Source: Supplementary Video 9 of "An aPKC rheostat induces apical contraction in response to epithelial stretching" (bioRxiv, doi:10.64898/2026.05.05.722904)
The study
The authors use the follicle cells of Drosophila egg chambers, an epithelium surrounding the germline cyst with its apical side facing the germline. They examine how polarity proteins, including the aPKC substrate Yurt, relate to cell shape and to mechanical stretching.

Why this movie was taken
It is part of a test of mechanical stretching in early egg chambers that do not normally elongate at this time. Egg chambers are cultured ex vivo and pressed under a coverslip to stretch the follicle cells. Yurt is tagged with GFP at its endogenous gene; no mutation or drug is mentioned for this movie. One greyscale panel shows a close-up, with GFP-Yurt bright; the yellow label reads "Close-up of GFP-Yurt under compression". Six frames, one every 5 min, span about 25 min; no clock is printed, and the delay between the start of compression and the first frame is not stated. The legend gives a 10 µm scale bar. The exact stage is not stated.

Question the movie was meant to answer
Where is GFP-Yurt in the follicle cells during compression, and does its distribution change over time?

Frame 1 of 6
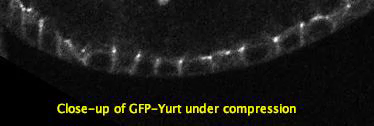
The follicle cells form a single-layered epithelium wrapped around the germline cyst, seen here in cross-section, with their apical surfaces against the dark germline and their basal surfaces facing outward. Yurt is a FERM-domain protein of the membrane cortex. In other work it supports lateral identity and restrains apical Crumbs and aPKC activity, while aPKC phosphorylates Yurt and limits its action at the apical side; Crumbs can also recruit Yurt apically later in epithelial development. Where Yurt sits therefore reflects the balance between these opposing systems. Compression asks whether stretching alone can shift that balance in cells that would not normally be elongating yet.

Already under compression, the cells hold GFP-Yurt along their lateral contacts, with the strongest accumulations where these contacts meet the apical surface, probably near the apical junctions. The basal side is only faintly labelled. Several cells also carry Yurt along part of the apical surface, as short bright stretches facing the germline, while neighbours show little there. The cells range from roughly cuboidal to somewhat flattened. The patchy apical pool could be an early stretch response, but it could equally predate compression or come from an oblique cut through junctions; without an uncompressed frame, this image cannot decide.

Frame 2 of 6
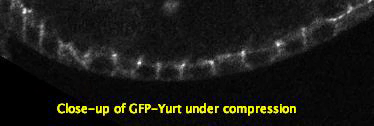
Over these five minutes the follicle cells keep Yurt mainly on their lateral contacts and concentrated at the apical-lateral corners, so compression has not dissolved its lateral domain. The apical pool changes from cell to cell instead of rising across the layer. One cell largely loses the bright cap it had facing the germline, while its neighbour now shows a sharper apical line. Elsewhere, separate apical spots on another cell have become a fainter, more continuous line.

Peripheral proteins such as Yurt can probably exchange between cytoplasm and cortex within minutes, so local binding and release are plausible. However, the layer has shifted slightly, and a small change of focal plane could produce the same gains and losses. Spacing between neighbouring contacts changes by only about 1%, and the cells are at most slightly shorter (about 5% on average, near the limit of what can be resolved). Strong new stretching is therefore not visible in this interval, how much flattening preceded filming is unknown, and a progressive move of Yurt to the apical side is not yet established.

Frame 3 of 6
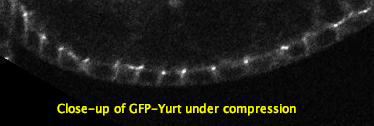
The follicle cells have become flatter in section: at the contacts that can be followed, their apical-basal height is roughly a tenth lower than five minutes ago, although neighbouring contacts are spaced almost as before. This fits continuing deformation under the coverslip, with any widening mostly out of view; a changed optical section could also contribute.

Yurt remains concentrated at the apical-lateral corners, where it appears as compact spots in several neighbouring cells. Two corners in the middle of the layer have brightened while others have dimmed, so there is no uniform junctional gain. The apical line between two corners has faded, and the lateral membranes beneath them are fainter, although other contacts still carry Yurt along their length. Farther along, a short bright stretch now reaches from a corner across part of the surface facing the germline. Apical Yurt is therefore still local and variable.

Yurt could be binding more strongly near some junctions, perhaps through partners such as Crumbs, but no partner is imaged here. The whole layer has shifted outward and different membrane profiles have come into view, which could also sharpen corners and dim tilted lateral membranes.

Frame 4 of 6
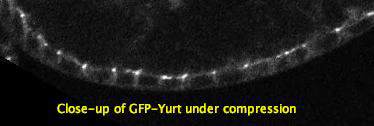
Yurt now extends from the apical corners onto the surface facing the germline in several follicle cells, the broadest apical signal so far. In the middle of the layer, a corner that held a compact spot five minutes ago carries a short apical bar, and its neighbour has lengthened too. The larger gain is local: along one flank a nearly continuous apical line links corners across adjacent cells where the signal had been mostly separate spots, while total apical coverage in the middle of the layer has hardly risen. Other cells still have little apical Yurt, and many lateral contacts remain labelled, so this is partial spreading, not a wholesale switch of domain.

The cells have barely changed height in these five minutes, but they are now about 15% flatter than at the start of filming, with only about 3% wider spacing along the section. Yurt is therefore spreading during or soon after a modest flattening, and the frames cannot say whether it answers new or sustained strain. Yurt may be binding apical cortex outward from the junctions, for example through Crumbs or because aPKC excludes it less, but neither is imaged. The layer has again shifted outward, and a junction cut obliquely could mimic a short bar. The multi-cell line is harder to explain that way, although lateral contacts beneath it have blurred.

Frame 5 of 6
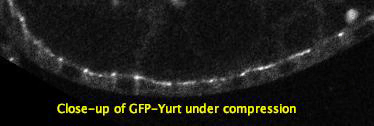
Yurt now lines most of the apical surface in many follicle cells, the clearest shift so far. The short bars and corner spots of five minutes ago have given way to a thin, slightly broken line facing the germline that runs across the middle of the layer and into the neighbouring stretch, where the multi-cell line persists and has brightened. Lateral contacts have faded in most of these cells, and a diffuse signal fills their bodies. One cell still shows its lateral sides, so the change is not uniform.

Yurt has probably bound apically where aPKC normally limits it, perhaps drawing on lateral Yurt through the cytoplasm; these frames do not track molecules or show aPKC activity. The total signal in the layer rises slightly, so the apical gain cannot be read simply as a transfer from the lateral side. The layer has moved outward again, and a tilted section could blur lateral membranes, but it would less easily create a thin apical line over so many cells.

The middle of the layer, where the new line appears, is about 10% thinner than five minutes ago, although the few contacts still traceable keep their spacing, so stretch and redistribution may be proceeding together. In other work, excess Yurt raises apical myosin and constricts follicle cells (PMC8282337), so an apical pool could help cells resist stretch, but myosin is not imaged.

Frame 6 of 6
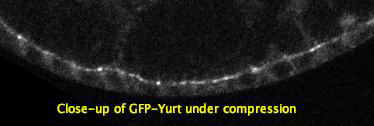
Yurt's apical localisation has evened out along the epithelium: a thin line facing the germline runs almost unbroken through the middle of the layer and into both flanks, including the one where it was patchy five minutes ago. The line is more even than before but not brighter overall, since the strongest multi-cell stretch has dimmed. Yurt still peaks at a few apical corners, while lateral contacts are mostly faint, with a few weakly visible, and diffuse signal remains in the cell bodies. The apical state has therefore held for at least two frames and filled in, but these frames do not show a further large transfer from lateral to apical cortex.

The layer has moved and its flank curves less, so individual cells cannot be matched securely and some lateral loss may reflect the changed section. The layer is no thinner than five minutes ago. Over 25 minutes, Yurt's apical spread accompanies and outlasts a modest flattening of the cells, which fits a response to stretch. In follicle cells, inhibiting aPKC also brings Yurt to the apical side, and this needs Crumbs' Yurt-binding motif (PMC8282337), so weaker aPKC exclusion is a plausible route. Without an uncompressed control shown here, time in culture could also contribute.

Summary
Follicle cells maintain their apical-basal axis through mutual antagonism. In other work, aPKC phosphorylates Yurt and limits its action apically, while Yurt supports lateral identity and restrains apical Crumbs and aPKC. In follicle cells, inhibiting aPKC sends Yurt to the apical side, and this needs Crumbs' Yurt-binding motif; excess Yurt raises apical myosin and constricts the cells (PMC8282337). Yurt's position therefore reads out this balance and may set apical contractility.

At 0–5 min of filming, already under compression, the cells held GFP-Yurt on lateral contacts and at apical-lateral corners, with patchy apical stretches that varied between cells. At 10 min several corners were compact spots, some brighter and some dimmer than before, without a general apical gain. At 15 min Yurt extended from several corners as short apical bars and, along one flank, formed a line across adjacent cells. By 20 min it lined most of the apical surface in many cells while lateral contacts faded, and at 25 min the apical line was more even and nearly unbroken, but not brighter overall. Where contacts could be followed, cell height fell by about 15% in the first 15 min and the middle of the layer thinned further by 20 min, while spacing along the section grew only about 3%. Yurt therefore spread apically during and after a modest flattening.

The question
During compression, GFP-Yurt shifts from a mainly lateral and corner distribution, with local apical patches (0–10 min), through partial apical spreading (15 min), to a largely continuous apical line with weak lateral labelling (20–25 min). The movie answers the descriptive question fairly clearly: frames 1 and 2 against frames 5 and 6 show the change, and frame 4 shows an intermediate. Corners were already bright at the first frame, so the movie shows the spread from junctions better than the first accumulation there. A companion compressed chamber (Movie S7) also gains apical Yurt over about 70 min, though more slowly and keeping more lateral signal.

The movie only partly supports stretching as the cause. The cells do flatten, but there is no pre-compression frame or uncompressed control, the layer moves, and individual cells cannot be matched securely at the end. A changed optical section could explain some lateral loss and some of the apparent thinning, but less easily the long apical line.

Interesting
1. Yurt may spread apically from the corners. Compact spots at 10 min precede short bars at 15 min and a line at 20 min, and acute aPKC inhibition in the companion movies also ends in a continuous apical line, so stretch may act by weakening aPKC. Junctions might supply Yurt or provide binding sites. Confidence is moderate to low, because oblique sections mimic bars. Fast volumetric imaging, photoconversion of corner Yurt and an aPKC activity reporter would test this.

2. Diffuse signal appears in the cell bodies as lateral contacts fade at 20 min, and the total signal in the layer rises slightly instead of staying constant. Yurt could pass through the cytoplasm, or tilted membranes could blur. Confidence is low. Photobleaching or photoconverting lateral Yurt, with a membrane marker to correct for tilt, would separate these.

3. Faint lines cross the germline from about 15 min, probably at germline cell contacts. Companion movies show GFP-Yurt on such contacts from their first frame, so germline cells probably carry Yurt and the lines here probably came into view as the section changed. Germline cortex could contribute to the "apical" line, since light microscopy cannot separate the two apposed membranes. Confidence is moderate that the germline carries Yurt and low that it supplies the line. Tagging or depleting Yurt only in germline or follicle cells would show which tissue does.

